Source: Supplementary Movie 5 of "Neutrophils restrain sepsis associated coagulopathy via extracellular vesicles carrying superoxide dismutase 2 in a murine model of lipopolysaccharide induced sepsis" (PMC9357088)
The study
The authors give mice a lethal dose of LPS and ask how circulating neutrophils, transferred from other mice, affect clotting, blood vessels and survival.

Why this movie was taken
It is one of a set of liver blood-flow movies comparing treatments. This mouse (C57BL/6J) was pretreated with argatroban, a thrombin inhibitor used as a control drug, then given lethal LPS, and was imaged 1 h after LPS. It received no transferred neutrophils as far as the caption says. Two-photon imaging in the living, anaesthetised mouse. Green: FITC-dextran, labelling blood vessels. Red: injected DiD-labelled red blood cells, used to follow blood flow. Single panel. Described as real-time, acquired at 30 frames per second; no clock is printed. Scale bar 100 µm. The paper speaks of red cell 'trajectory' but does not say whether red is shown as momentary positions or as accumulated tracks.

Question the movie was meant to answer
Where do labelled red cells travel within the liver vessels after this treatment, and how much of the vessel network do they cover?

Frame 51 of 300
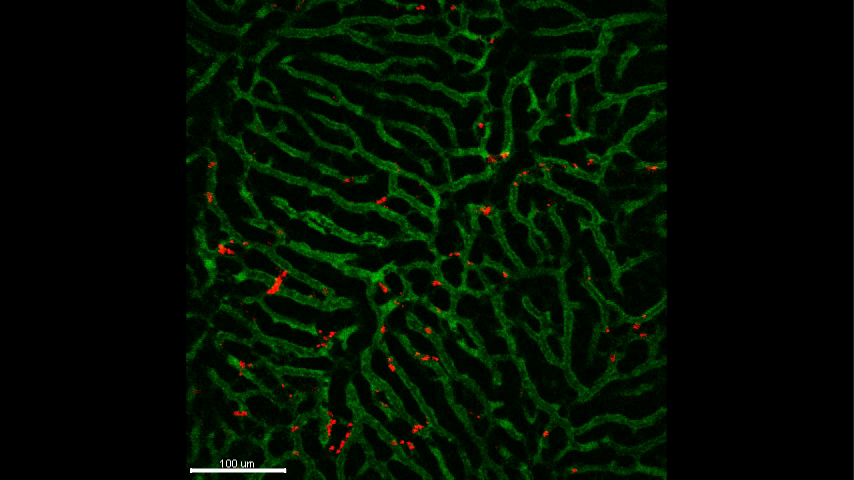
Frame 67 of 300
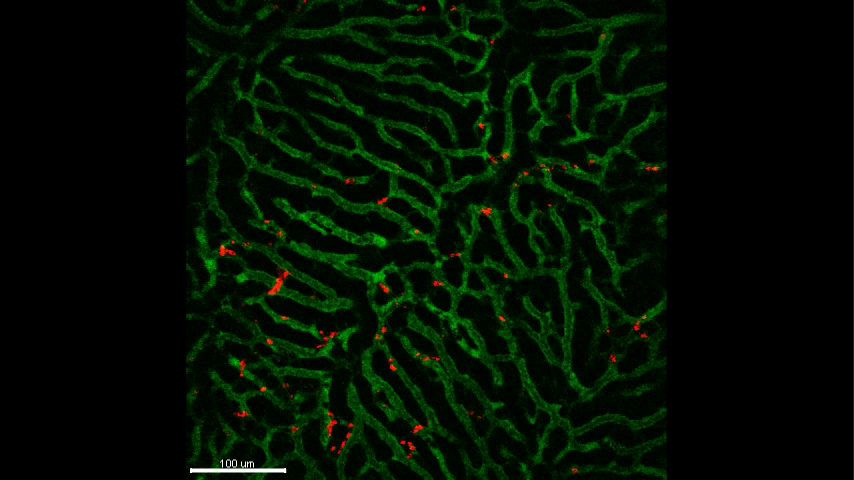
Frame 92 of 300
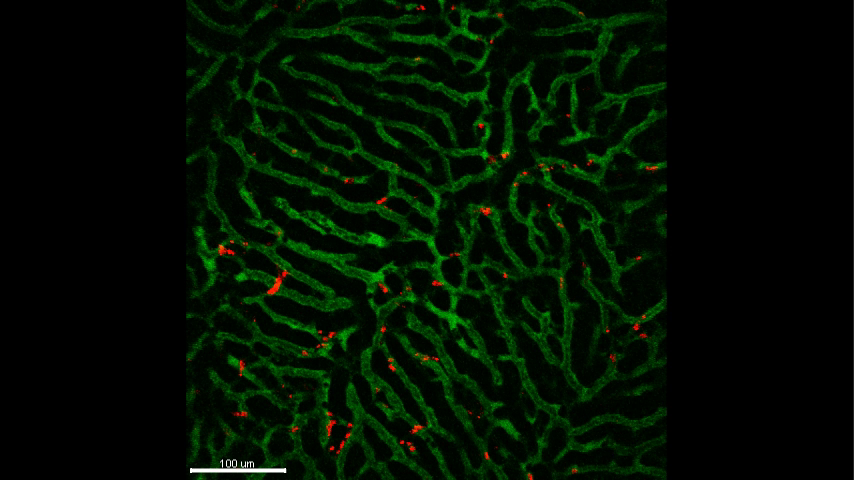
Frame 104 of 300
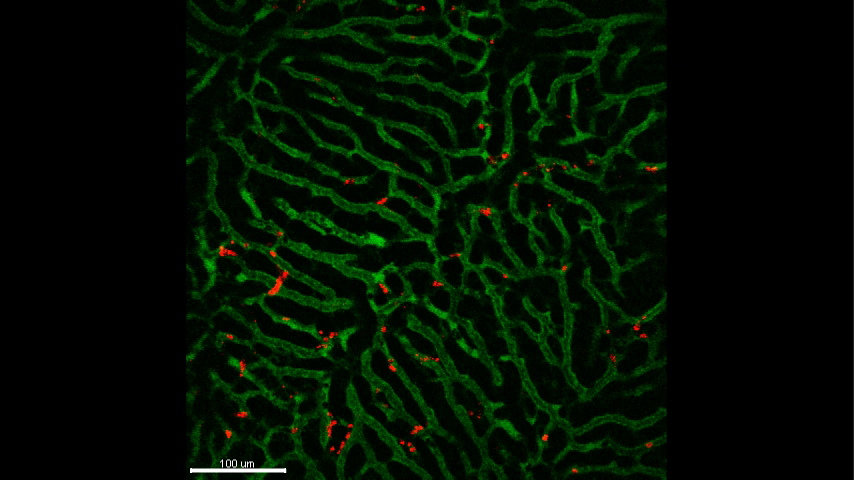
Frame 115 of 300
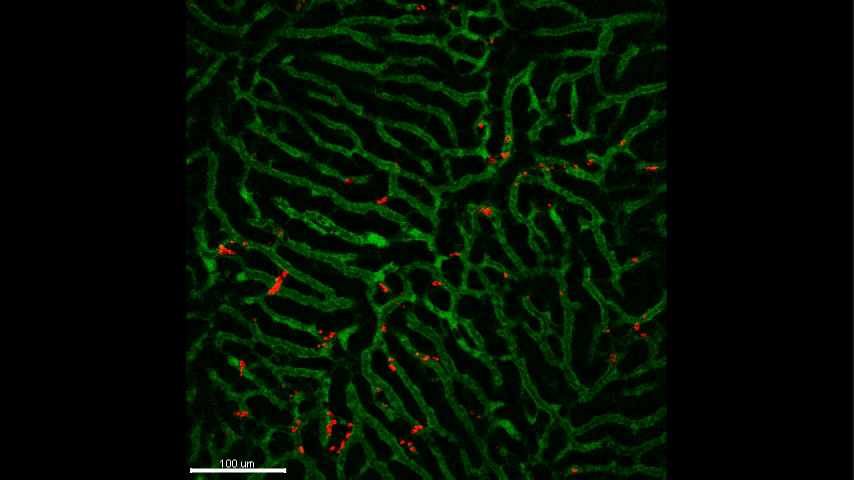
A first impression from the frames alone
One branch mouth catches labelled red cells twice, and plasma enriches beyond the second one. Seen: one labelled cell pauses here at about frames 27-45 and moves on. Another stops at about frames 185-191, and FITC-dextran beyond it rises by about a third. Inference: a single cell at a tight mouth can act as a temporary sieve, which would be a small, direct version of the plasma-filled sinusoids whose plugs are unseen. Two events are few, the second is cut off by the end of the live section, and chance or local adhesion remain possible.

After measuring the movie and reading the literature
One stuck cell seems to filter a capillary
In one living mouse liver, a labelled cell lodged twice at the same narrow branch mouth, and both times the short vessel beyond it brightened as if it held plasma with fewer red cells; when the first cell slipped through, the vessel returned to normal within about two frames, while the second release was not recorded.

What cannot be tested comes first. This movie does not measure plasma speed, the width of the mouth, or whether an unlabelled cell shares the plug. The account below rests on two events at one mouth in one mouse.

In the liver's smallest vessels red cells exclude the dextran that marks plasma, so a stretch with fewer red cells should look brighter. At a narrow branch mouth a labelled cell stops for frames 27-45. The short segment beyond brightens from about 46 to 68 units. In frame 46 a labelled cell is inside that segment, and by frame 47 brightness is 50. A second cell stops at frame 185 and the segment climbs from 52 to 85 before the live recording ends. So brightening is seen in 2 of 2 long stops, and reset in the 1 release recorded. The first reader missed the first rise, which was a stated refutation test. None of 190 time shifts matches the coupling. Drift, widening and saturation are excluded.

The best reading is a temporary sieve: red cells are held back while some plasma enters, past the cell or from the junction. The coupling is seen; the sieve is inferred.

Several measurements limit it. Of 23 labelled-cell pauses detected here, 21 brighten nothing nearby, so stopping is not sufficient. Of 16 brightening episodes, 14 are elsewhere and mostly lack a matching labelled cell. The first rise takes about ten frames and the second mostly one. Neighbouring regions shift by up to about 4 units in single windows. A higher pause rate at this mouth was not shown.

The exact sequence was found in 0 of 3 other movies. Two show a relative: in Movie 4 a labelled cell moves with a dark stretch beside a bright segment, and in the PBS control a large labelled cell has the bright plasma behind it. Nothing ties the event to sepsis or argatroban.

Why the cells lodged is unknown. About 100 million dyed cells were injected, a small fraction of the total, so two dyed plugs at one mouth raise the suspicion that dyed cells jam more easily. The site was chosen for its dyed stops, so this is only a lead.

In what was read, the paper reports area ratios and attributes poor perfusion to clots. Fig. 2 and the peer review file were opened; the Supplementary Information and Figs 3, 4, 6 and 7 were not. Brief capillary stalls are known from brain and uneven sharing of cells and plasma is known from networks (abstracts). What is left as new is a liver example with a visible plug: a new case of a known kind.

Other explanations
1. Chance coincidence. Against: 0 of 190 circular shifts match. Limit: two events. About 3%.
2. Display, focus, drift, bleed-through or saturation. Against: neighbours steady when pooled, drift <=0.2 px, maximum 152, dim neck between red cell and bright segment. About 2%.
3. Unlabelled leukocyte or red cell is the true plug with the labelled cell caught on it. For: most brightenings lack a labelled cell and the Movie 4 plug is a dark stretch larger than the red spot. Against: the recorded release coincides with the labelled cell moving on (1 of 1), and the second plug is again labelled. About 15%.
4. Dilation with dextran pooling. Against: width slightly smaller. About 1%.
5. Full stasis, or reversed or rearranged flow through the junction instead of leakage past the cell. Plain stasis should trap red cells and not brighten. Backfill from the junction is possible: the rise starts near the junction end. About 10% as the sole account.
6. Special adhesive site or Kupffer cell. Not testable here: no stain, and some other spots also show repeated pauses, many of them flicker of static cells.

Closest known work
Nearest opened: PMC10495839, brief stalls in mouse brain capillaries by two-photon dextran imaging, defined by stationary red cell shadows. Same: transient single-vessel stalls. Different: brain, stationary shadows in the stalled vessel, no labelled cell at a mouth with brightening beyond it. Left as new: two examples in liver of a visible labelled cell whose stop coincides with brightening of one segment.
PMC12340613 (opened): red cell flux and oxygen in brief cortical stalls; no identified plug in the passages read.
Abstracts only: PMC5114676 and PMC6750893, uneven red cell and plasma sharing at bifurcations, same principle without a lodged cell; PMC1550823, erythrocyte velocity and cell sticking in septic rat liver; PMC9204343, microsphere plugs in brain capillaries.
Eight searches returned no liver recording of one labelled cell gating red cell entry; the searches cover only open titles and abstracts.

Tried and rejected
Loose pause detection gave 118 pauses in this movie, largely flicker of stuck dim cells; tightened to 23, of which some are still flicker. An unusually high pause rate at this mouth was not established. Rejected after viewing: Movie 3 frames 123-191, a cell pair present all along; Movie 4 frames 8-21, cells crossing an already bright vessel; Movie 2 frames 167-191, beside static red cells. Not inspected: Movie 2 frames 149-152 and Movie 3 frames 7-10. Cell size (27-32 px stalled, moving median 23, 90th percentile 35) does not tell single cells from doublets or leukocytes. The low chance value for two labelled plugs was downgraded because the site was chosen for its labelled stops. The first version of this report put altered dyed cells at 65% and the interpretation as fully supported; both were too strong.

